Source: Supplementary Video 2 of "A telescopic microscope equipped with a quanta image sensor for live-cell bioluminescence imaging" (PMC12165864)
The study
The authors build a microscope (the QIScope) that pairs a low-light quanta image sensor camera with a telescope placed between two objective lenses, and test it on weak bioluminescence from living cells, comparing it with a conventional EMCCD-based bioluminescence microscope.

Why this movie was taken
It is part of the comparison of the two microscopes for imaging extracellular vesicles; this one is from the QIScope. The cells are immortalized mouse embryonic fibroblasts stably expressing NanoLuc luciferase fused to CD63, a tetraspanin used as an exosome marker. Light comes from the enzyme acting on added Nano-Glo Live Cell Substrate, with no excitation light. Single panel, one intensity channel in false colour (dark purple low, pale yellow high); the display appears set for faint signal, so bright areas look saturated. Frames were denoised by a deep-learning method (Noise2Noise). White boxes are regions marked by the authors. Exposure 2 s; printed clock 00:00 to 05:00, read as min:s. Scale bar 100 µm.

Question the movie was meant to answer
What CD63-linked signal can be detected within and between the cells, and how does it behave over a few minutes?

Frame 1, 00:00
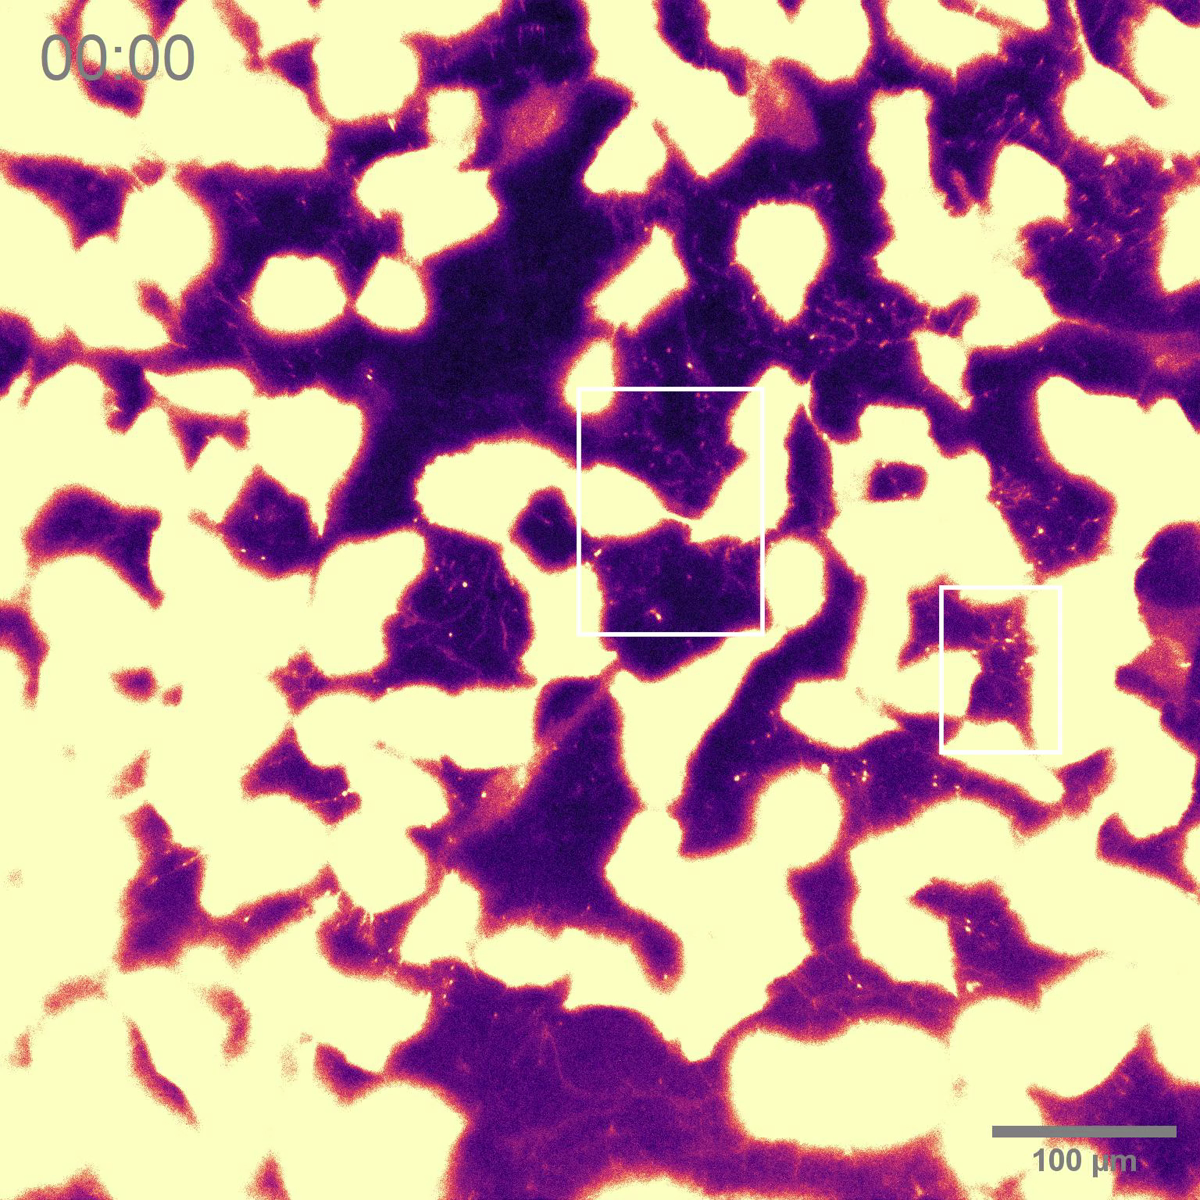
These fibroblasts carry NanoLuc on CD63, a tetraspanin that cycles between the plasma membrane and late endosomes. There it is packed into the internal vesicles of multivesicular bodies. When such a body fuses with the cell surface, those vesicles leave as exosomes; CD63 can also leave on vesicles budding from the surface or on membrane left behind by migrating cells. NanoLuc emits as it oxidises its substrate, so brightness reports the amount of tagged protein and also the substrate and oxygen reaching it. The experiment asks whether the faint CD63 outside the cell bodies can be followed over minutes.

At the start, the enzyme is already active and the cells form a patchy, subconfluent network. Most cell bodies exceed the display range, hiding their endosomes, while a few elongated cells glow only weakly, probably because they express less reporter. In the gaps, CD63 marks discrete puncta and thin, winding or branching threads, including inside both boxed regions. The puncta could be vesicles, vesicle clusters or migrasome-like swellings; the threads could be retraction fibres, fine protrusions or trails of deposited membrane. They are dense in some gaps yet nearly absent from the large upper one, so this CD63 is locally distributed rather than a uniform haze. One frame cannot separate moving vesicles from anchored material.

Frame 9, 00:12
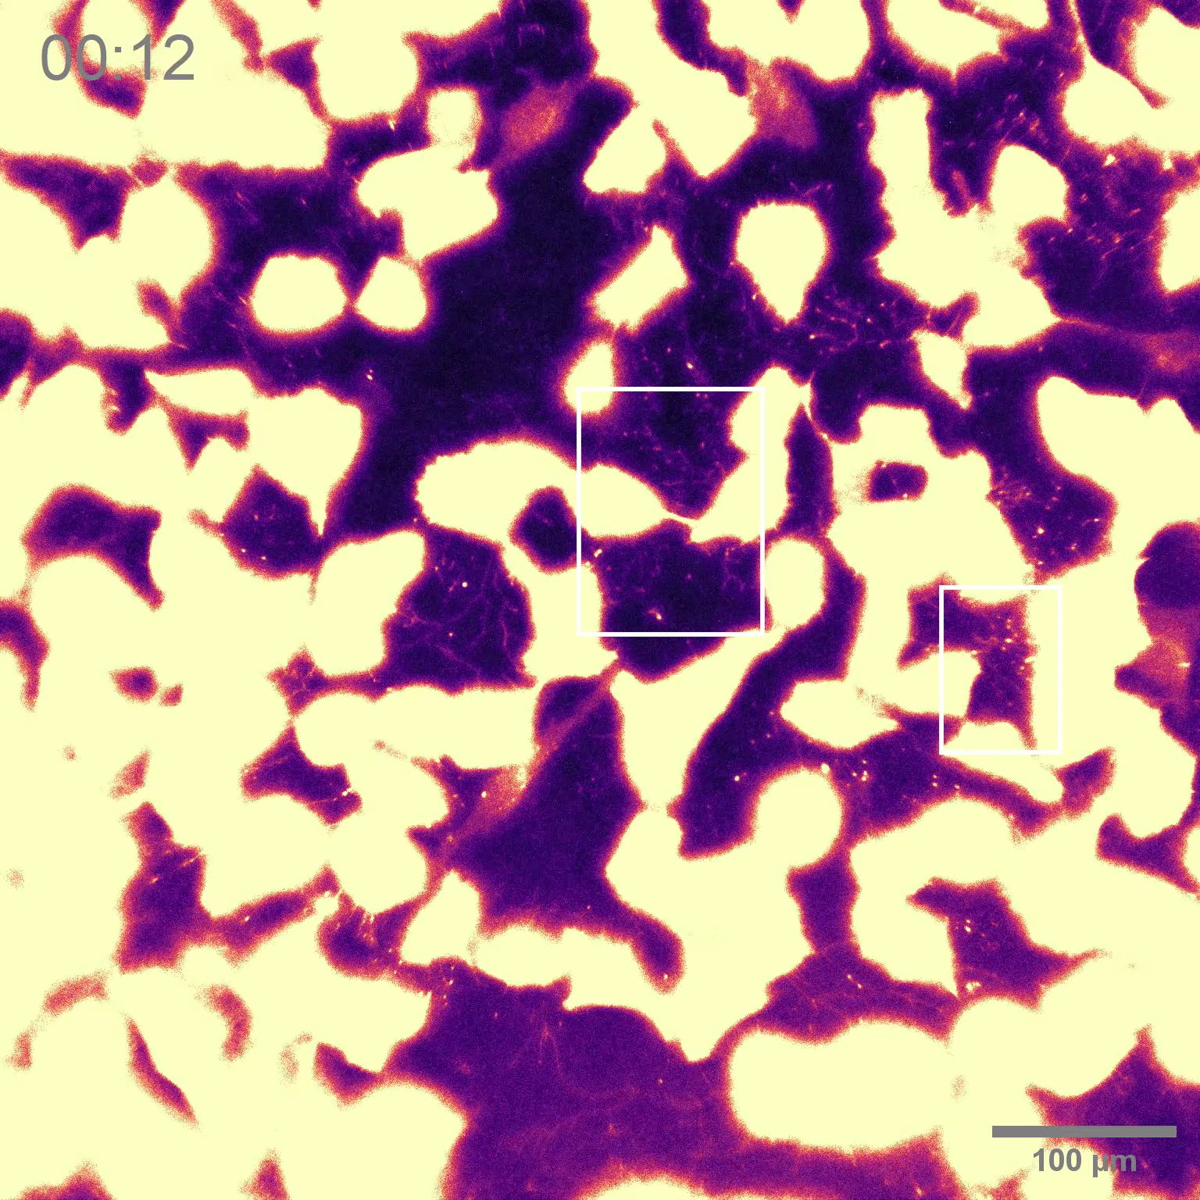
Much of the resolvable CD63 between these fibroblasts behaves as if it is held in place, but not all of it. Over 12 s the brightest puncta keep their positions, including the lone one in the thread-filled gap beside the larger box and the close group near that box's lower edge. The main winding threads also keep their paths. A free vesicle about 100 nm across should diffuse well over 10 µm in this time and smear during a single 2 s exposure. These puncta are therefore probably stuck to the substrate or matrix, or attached to thin cell processes or deposited membrane.

One fainter punctum behaves differently. In the upper half of the larger box, just off the sloping margin of the left cell, it stays still for about 10 s and then shifts some 2.5 µm toward the bridge joining the two cells there. It is mobile, yet slower than a free vesicle, so it may be a vesicle that sticks and lets go, or cargo on a process too thin to see.

The cell outlines hold, as expected for fibroblasts, which usually crawl only a fraction of a micrometre per minute. No release event can be identified, and fusion inside the saturated cell bodies would be hidden. Emission persists, so substrate and oxygen still support the enzyme.

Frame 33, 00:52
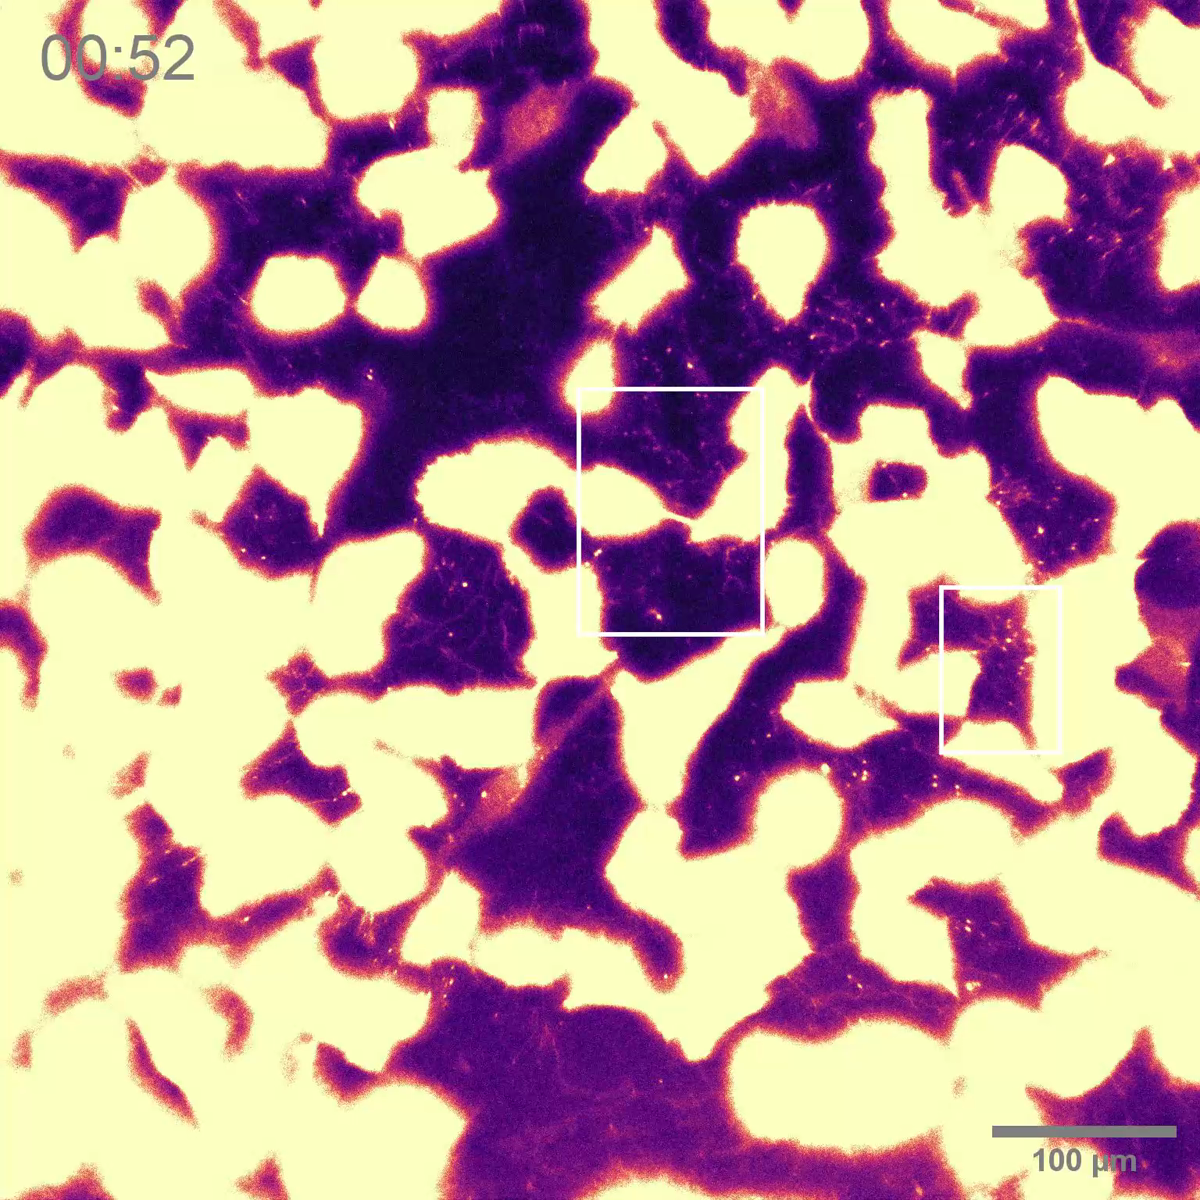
A small CD63-bearing particle travels between these fibroblasts while the brighter CD63 around it stays anchored. In the upper half of the larger box, the punctum that had begun to move goes on for about 12 µm beside the left cell's sloping margin, toward the bridge joining the two cells. It pauses for up to 10 s or so and then moves a few micrometres within one or two exposures. A free vesicle 100 nm across would typically wander about 25 µm in 40 s without such pauses, so this one probably binds and releases from the substrate or the cell surface. Slow transport along a faint cell process could look the same, and where the particle came from is not seen.

The lone punctum in the thread-filled gap, those in the polygonal gap to its left and the close group in the larger box hold their places throughout, as do the main threads and their branches. Active filopodia often grow or retract several micrometres per minute, so this favours adherent vesicles, retraction fibres or deposited membrane, though stable protrusions remain possible.

In the smaller box, a faint punctum in the open gap also wanders by a few micrometres, less certainly because it is close to the noise. The cells show no clear migration, and sustained emission indicates that substrate has not run out.

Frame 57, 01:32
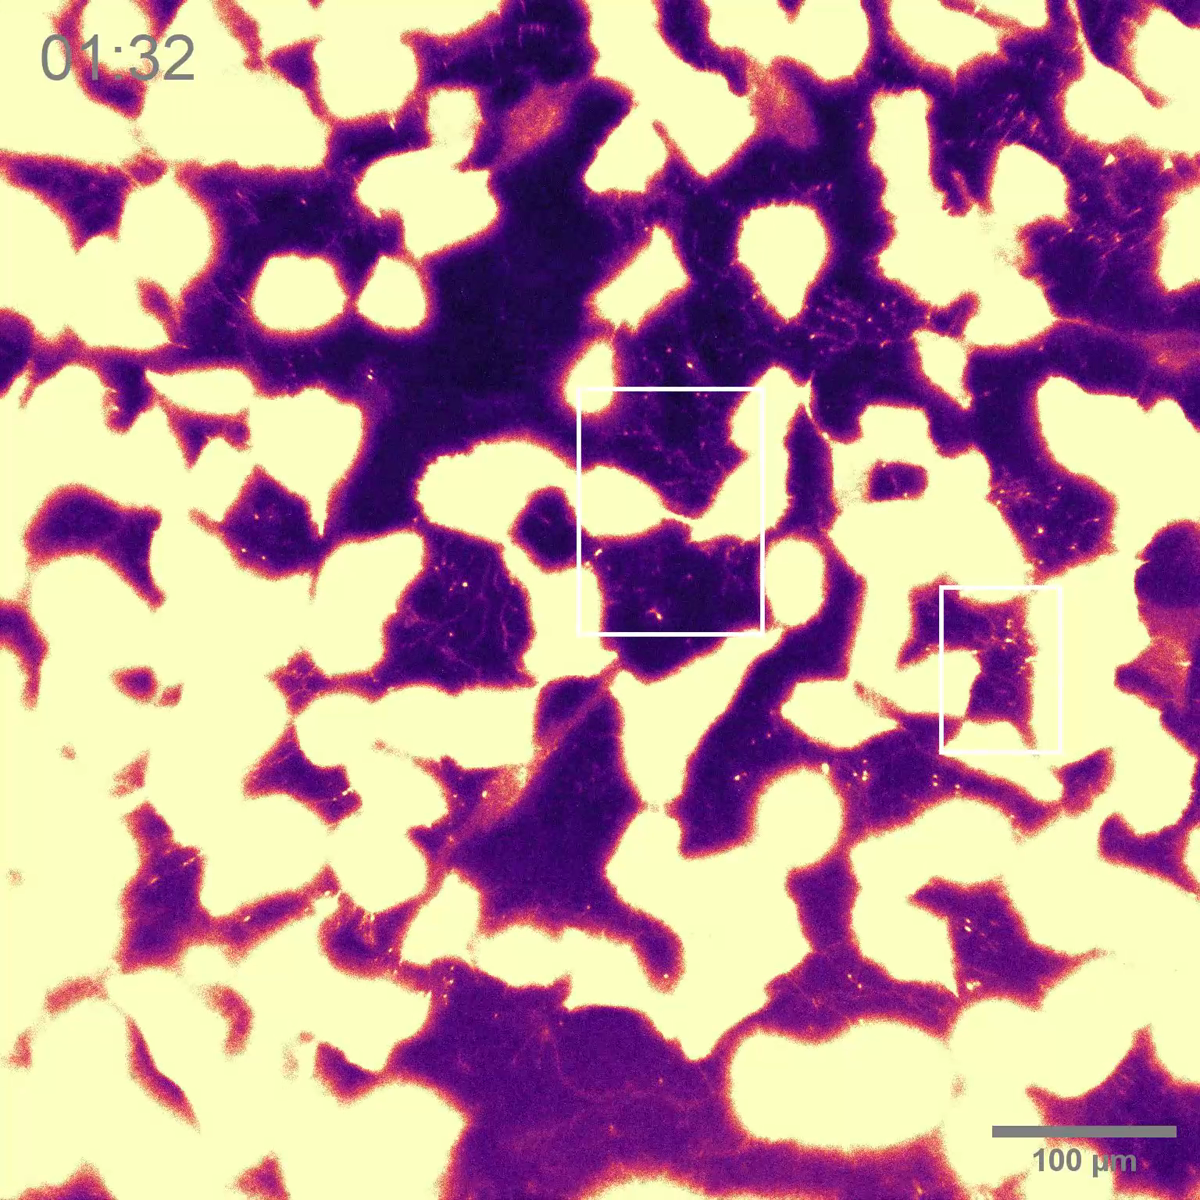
The mobile CD63 particle in the larger box reaches a cell. Over this interval it covers about 15 µm more, again with pauses, and by about 01:26 it meets the margin of the bridge joining the two cells, where the cell's own glow hides it. Its net path since the start is close to 30 µm in 86 s. Its net movement over tens of seconds exceeds what its small steps over 2 to 4 s predict for simple diffusion, which suggests repeated release and capture, or a bias toward the bridge. Binding, uptake or drifting out of focus there cannot be told apart.

The lone punctum in the thread-filled gap, the close group in the larger box and the main threads keep their positions, which strengthens the case for adherent vesicles or deposited membrane. In the smaller box, the faint wandering punctum fades after about 01:10, while those along the cell margin brighten and fade in place, so they do not establish secretion.

The weakly expressing cells keep a similar glow, so NanoLuc turnover is probably near steady state. Just left of the smaller box, a narrow seam within the saturated cells gradually falls below saturation without its sides moving; a slight fall in light output would be enough to reveal it.

The broad lower gap keeps a more even glow than the dark upper gap, perhaps from CD63 on a thinly spread cell or from scattered light.

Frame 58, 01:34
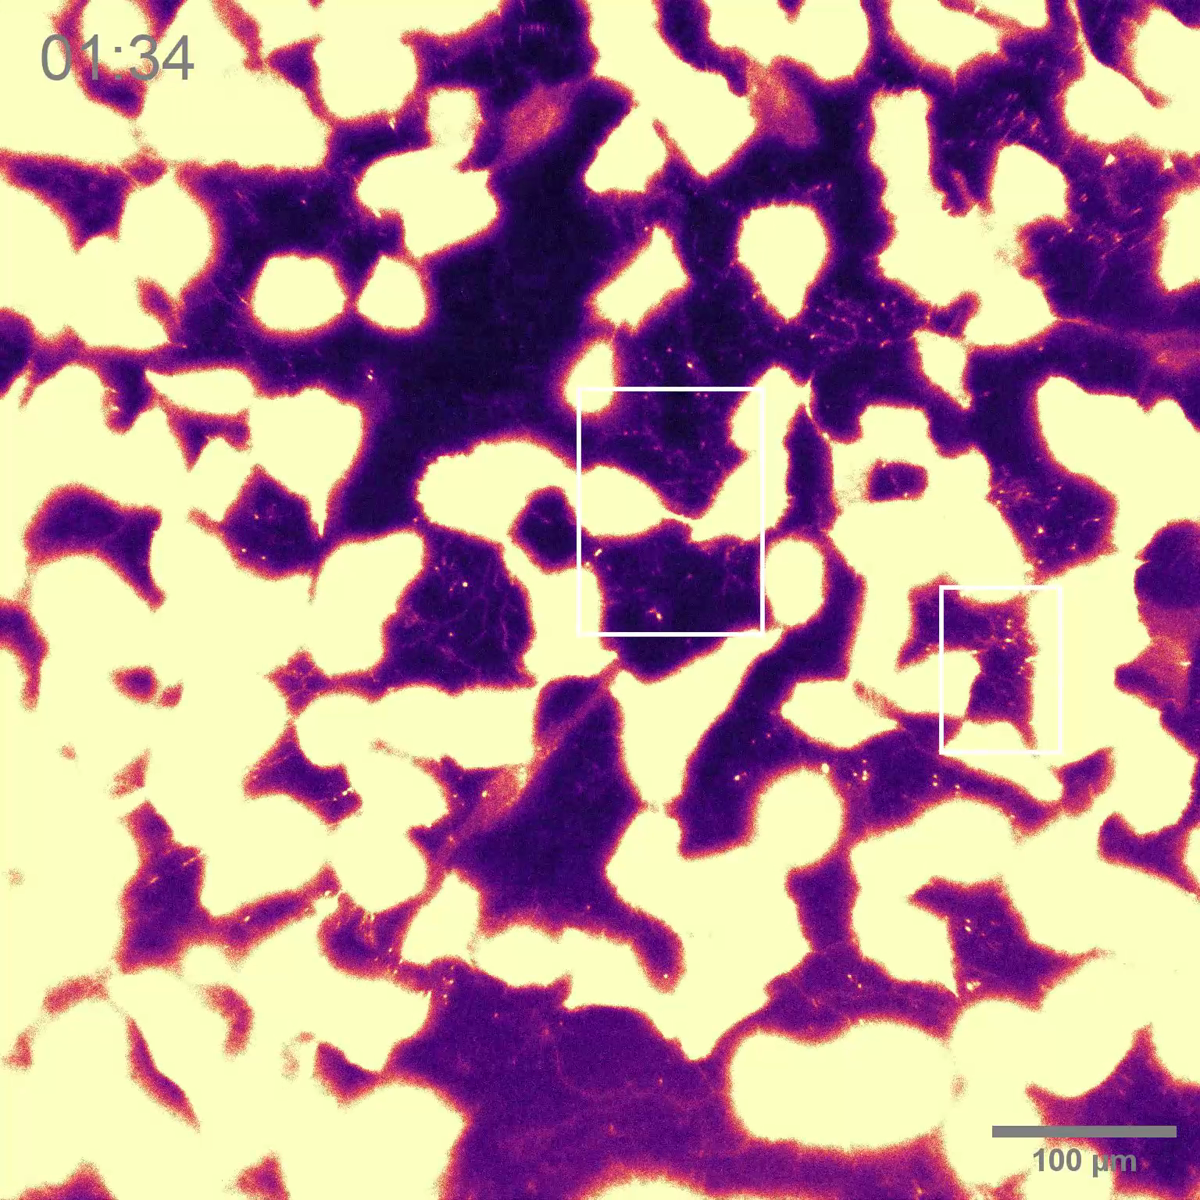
The system does not visibly change over these 2 s, about one exposure. The lone punctum in the thread-filled gap, the close group in the larger box and the main threads all stay in place. A free 100 nm vesicle would typically diffuse about 6 µm in this time, so the short interval again favours anchored CD63. It adds less than the longer holds already seen, because slow drift or crawling would not show in 2 s.

The comparison is more useful as a baseline for flicker. Faint specks, including those in the smaller box, differ slightly in brightness between these closely spaced exposures, probably because few photons arrive from so little enzyme and denoising reshapes what remains. This supports treating their earlier brightening and fading as uncertain rather than as secretion or uptake. The weakly expressing cells keep a similar glow, with no sign of a sudden change in NanoLuc turnover.

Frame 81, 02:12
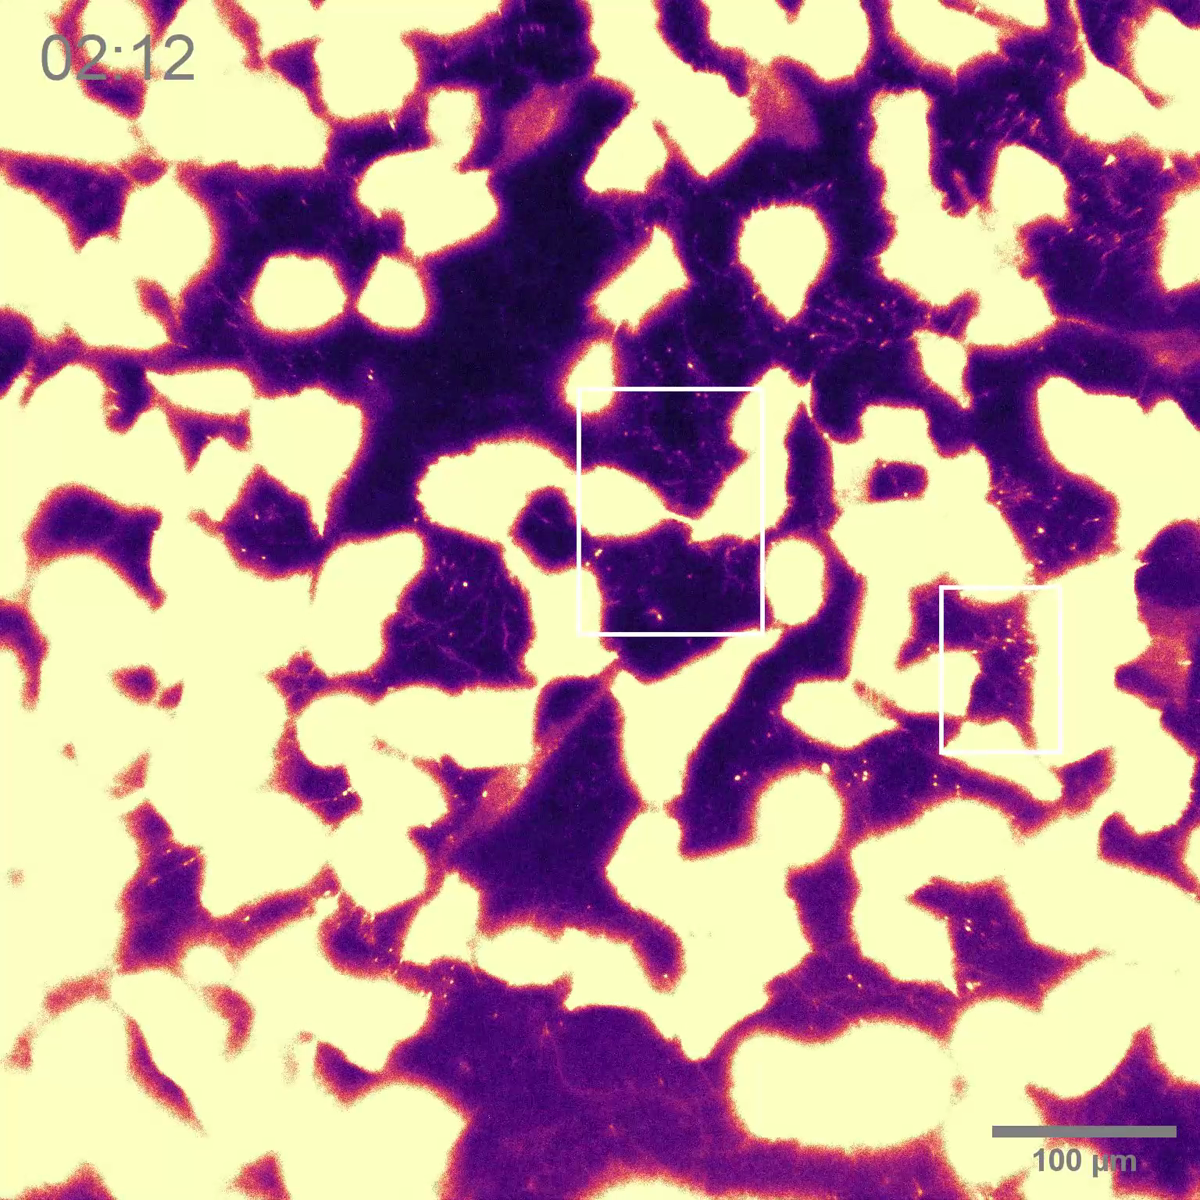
One of these fibroblasts changes shape. Among the crowded cells on the far left of the polygonal and thread-filled gaps, a bright cell edge pushes into a gap, starting at about 01:36 and slowing by about 02:08. It advances roughly 15 µm in 30 s, about 0.5 µm/s, and closes one arm of the gap, which loses about 400 µm². Local brightening was gained while the field as a whole tended to dim, so this is not a display effect. Lamellipodia of fibroblasts usually advance more slowly, so the rounded front is probably a pressure-driven bulge or a large bleb, or a cell body shifting as its adhesion gives way. CD63 alone cannot decide, because the saturated cell hides its interior.

Elsewhere the extracellular CD63 stays anchored. The lone punctum in the thread-filled gap, the close group in the larger box and the branching threads keep their places, and no particle can be followed away from the bridge where the mobile one was lost. Persistence does not show that the threads and puncta still belong to living cells: NanoLuc needs its substrate and oxygen but no ATP, so shed vesicles and abandoned membrane can glow as steadily as attached processes.

No new punctum clearly appears and stays in the open gaps. Puncta along the cell margin in the smaller box look somewhat clearer now, but within their earlier flicker, which does not establish secretion.

